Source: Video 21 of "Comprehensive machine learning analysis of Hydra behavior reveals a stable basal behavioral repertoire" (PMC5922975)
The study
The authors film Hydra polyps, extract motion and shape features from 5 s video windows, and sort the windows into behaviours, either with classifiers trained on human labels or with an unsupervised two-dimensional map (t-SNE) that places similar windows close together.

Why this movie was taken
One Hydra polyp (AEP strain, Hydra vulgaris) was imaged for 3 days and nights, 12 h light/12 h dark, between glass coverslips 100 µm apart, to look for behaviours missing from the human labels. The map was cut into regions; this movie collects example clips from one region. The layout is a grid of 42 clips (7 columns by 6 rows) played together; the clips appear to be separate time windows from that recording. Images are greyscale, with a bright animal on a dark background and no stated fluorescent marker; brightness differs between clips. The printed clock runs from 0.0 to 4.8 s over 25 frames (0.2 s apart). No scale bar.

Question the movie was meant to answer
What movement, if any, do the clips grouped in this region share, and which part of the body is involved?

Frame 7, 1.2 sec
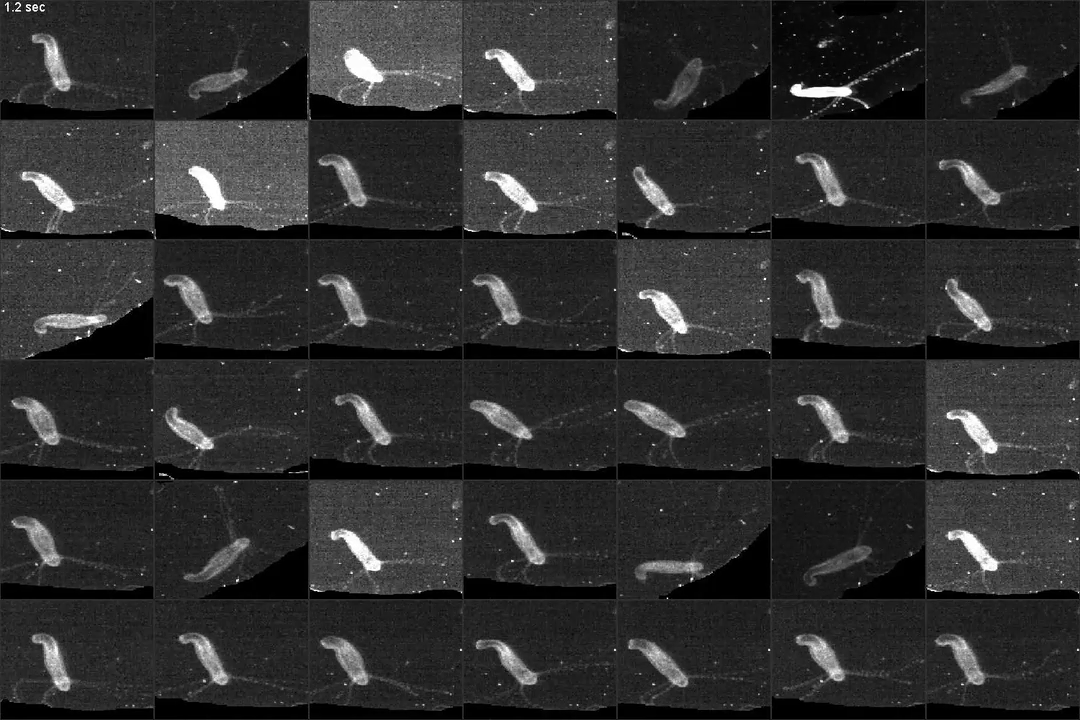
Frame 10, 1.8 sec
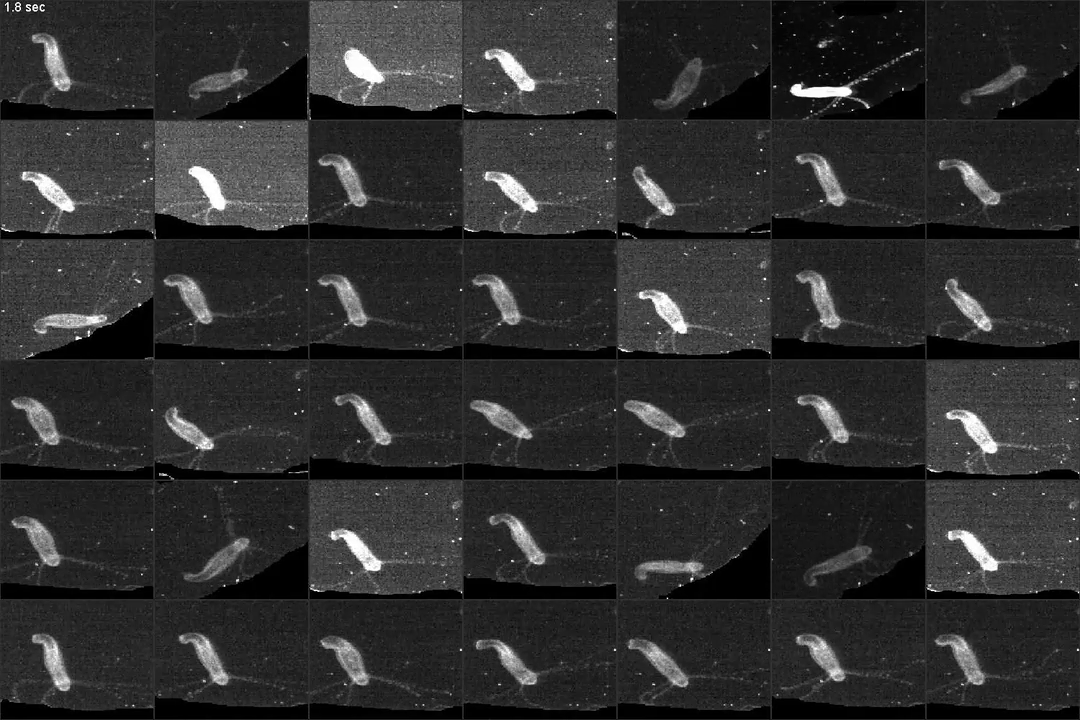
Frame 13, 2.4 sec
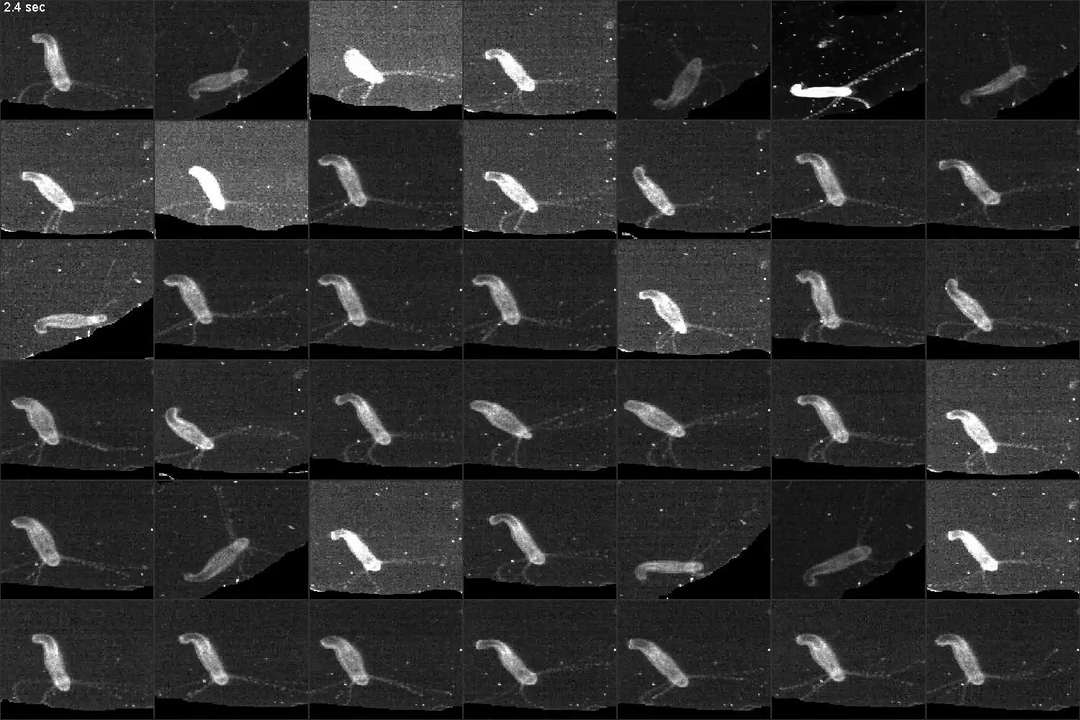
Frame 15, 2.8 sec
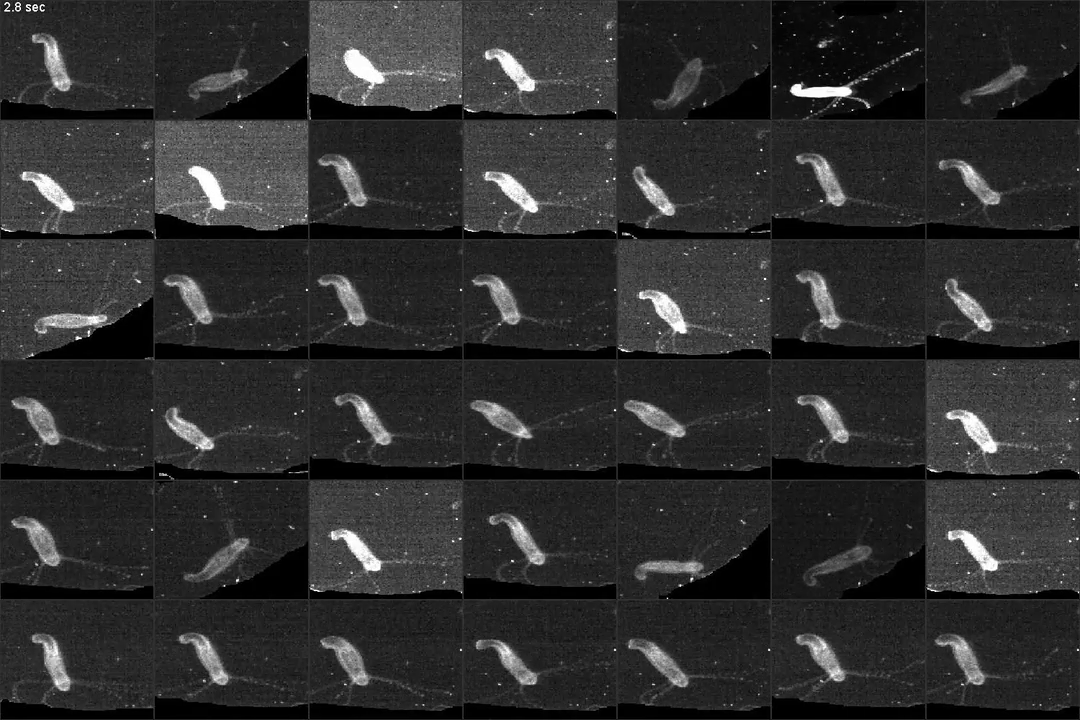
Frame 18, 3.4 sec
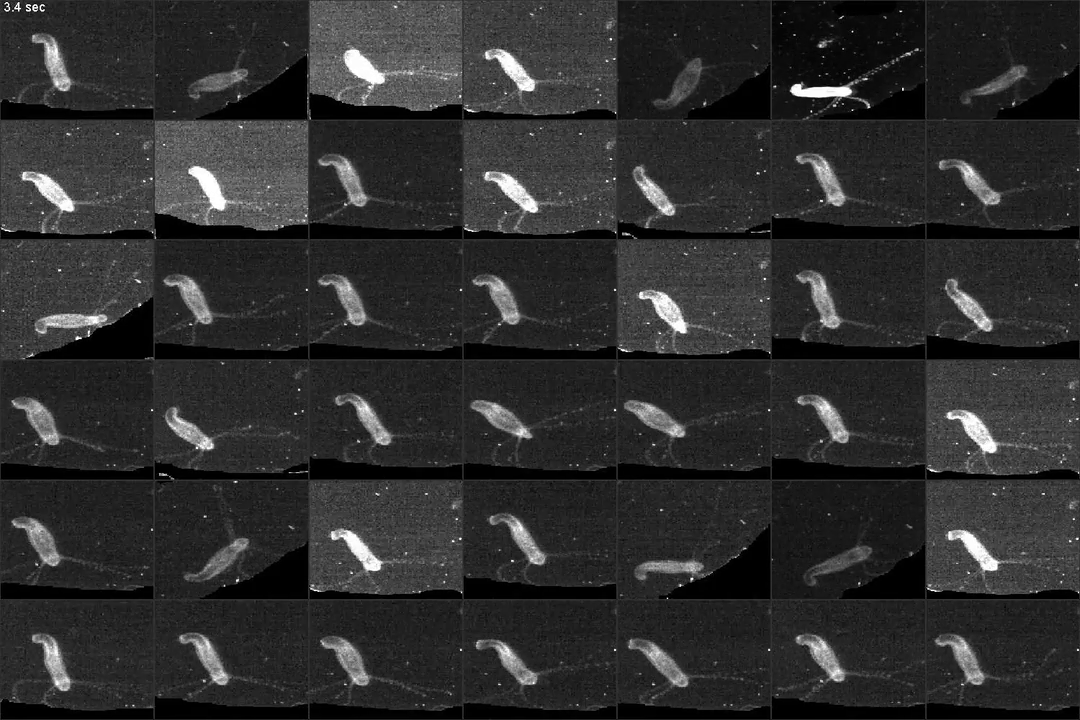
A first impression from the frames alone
Gentle, foot-anchored head reshaping and turning recurs as a low-amplitude action distinct from contraction, elongation or somersaulting. Frames: with foot and hooked peduncle still, one mouth cone narrows by about 30%, another head broadens by a quarter to a third, and a mouth end turns after about 3.4 s; the head usually changes more than mid-column. Inference: the polyp may have a spontaneous small hypostome movement that human labels missed. Its sign and size vary and many clips show little, so it is not yet one stereotyped act.

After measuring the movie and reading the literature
Hydra's mouth end gently narrows and widens
In 19 of 42 five-second clips the polyp's mouth end changed width more than in nearly all still clips while the foot stayed put, but the body often changed shape too and the source paper already reports this clip group as a pumping-like mouth-end movement.

What counts against the finding comes first. Of 42 clips, 23 show no mouth-end change beyond silent clips. Bending clips do not clearly differ (p=0.38), the seven posture-matched silent clips give only p=0.06 to 0.35, and the proper length control, slow elongation, could not be scored.

The movement itself is real in a minority. Measured from a tip tracked in every frame, head width varies more than in silent clips: median range 4.7% against 2.9%, with 19 of 42 clips above the silent 95th percentile. A noise-resistant test gives 11 of 42 against 1 of 42 (Fisher p=0.003). It recovered a planted taper without a false mid-column change. The foot moved at most 0.5 px in 18 of the 19 active clips, so foot-anchored is right; ten narrow and nine widen. The clearest cases, (4,4) and (3,5), taper 20-23%, less than the reader's 30%. The late turn in (5,2), about 7 degrees, comes with tip retraction and an 11% mid-column widening.

A head action distinct from contraction and elongation is not shown. Head change exceeds mid-column change in 13 of 19 active clips and 22 to 25 of all 42. Clips (3,3) and (5,2) look like starting contractions. Removing tip position and mid-width takes the median head signal to noise, though that could also remove a real action tied to the column. In 8 of 19 active clips the tip hardly moves, so length alone is not the whole story.

Head and mid-column go opposite ways in 9 of 19 active clips, but also in 26 of 42 bending clips. I therefore infer slow whole-polyp shape change rather than a special pump. No fluid was imaged, no rhythm established, and the egestion link was not tested. All clips come from one animal, and several seem adjacent in time, so they are not independent and the p values are optimistic.

The source paper already names Video 21 as a novel, pumping-like hypostome movement associated with egestion. Figure 5 marks only egestion; Figures 4, 4 supplement 1 and 6 do not plot it. Ten literature searches and two further papers gave no closer account. What I add is a count and a check. The continuous recording, with blind-scored posture-matched controls, would decide whether the head acts alone.

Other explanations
1. Column shortening or lengthening alone, including contraction onset (0.25). For: 2 of 19 active clips, (3,3) and (5,2), have 2.5-3.3 px tip retraction with 11% mid-column widening, and the regression removes most median head signal. Against: 8 of 19 active clips have a tip range under 0.5 px, among them (4,4) and (3,5). The needed control, slow elongation, could not be scored because automatic head-end assignment failed (57% and 40% agreement in two test movies).
2. A separate head-only action missed by human labels, as the first reader proposed (0.1). For: 13 of 19 active clips change more at head than mid-column, and the 90th percentile head residual is 0.0088 against 0.0045 silent. Against: mid-column also changes in (4,4) and (3,5); bending does not clearly differ (p=0.38); neither blind scoring nor volumetric imaging was possible.
3. Clustering by noise, brightness and posture (0.1 as sole cause, a likely contributor). For: this and the silent movie are mostly noisy clips in few postures while bending and swaying clips are mostly clean, and 23 of 42 clips are not active. Against: 19 active clips exceed the noisier silent clips.
4. Out-of-plane tilt: untestable in one projection, limited by the 100 micrometre chamber.

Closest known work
PMC5922975 (source, opened): nearest known; same clips, body part and claim of an unlabelled spontaneous movement. What is left as new is only the measurement: 19 of 42 clips active, both signs, foot fixed, frequent column coupling.
PMC10770230 (review, opened by passages): lists contraction, elongation, swaying, bending and egestion, citing the source; no hypostome pumping in the passages found.
PMC8144215 (opened by passages): neuron subsets in hypostome; nothing on this movement in the passages found.
PMC8324302 and PMC7452734 (not opened, search results only): contraction and mechanosensory circuits.
From memory, not reached by searches: Shimizu and colleagues on Hydra digestive movements; Dupre and Yuste 2017 on radial contraction. Leads only.

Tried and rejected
Fixed-frame head width: tip movement mimics narrowing or widening ((1,2), 26% down to 8%). Automatic head-end detection for video 13: failed its check, so its comparison is discarded. Head-mid opposition as a signature of this region: rejected, because bending clips show it as often. Duplicate clips: maximum high-pass correlation 0.14, so not copies. Stitching (5,3) to (5,7): widths jump at the join. First foot-shift run failed with a software error and was rerun. Saturated clips (1,3) and (1,6) are not relied on, though they stay in the 42-clip totals.

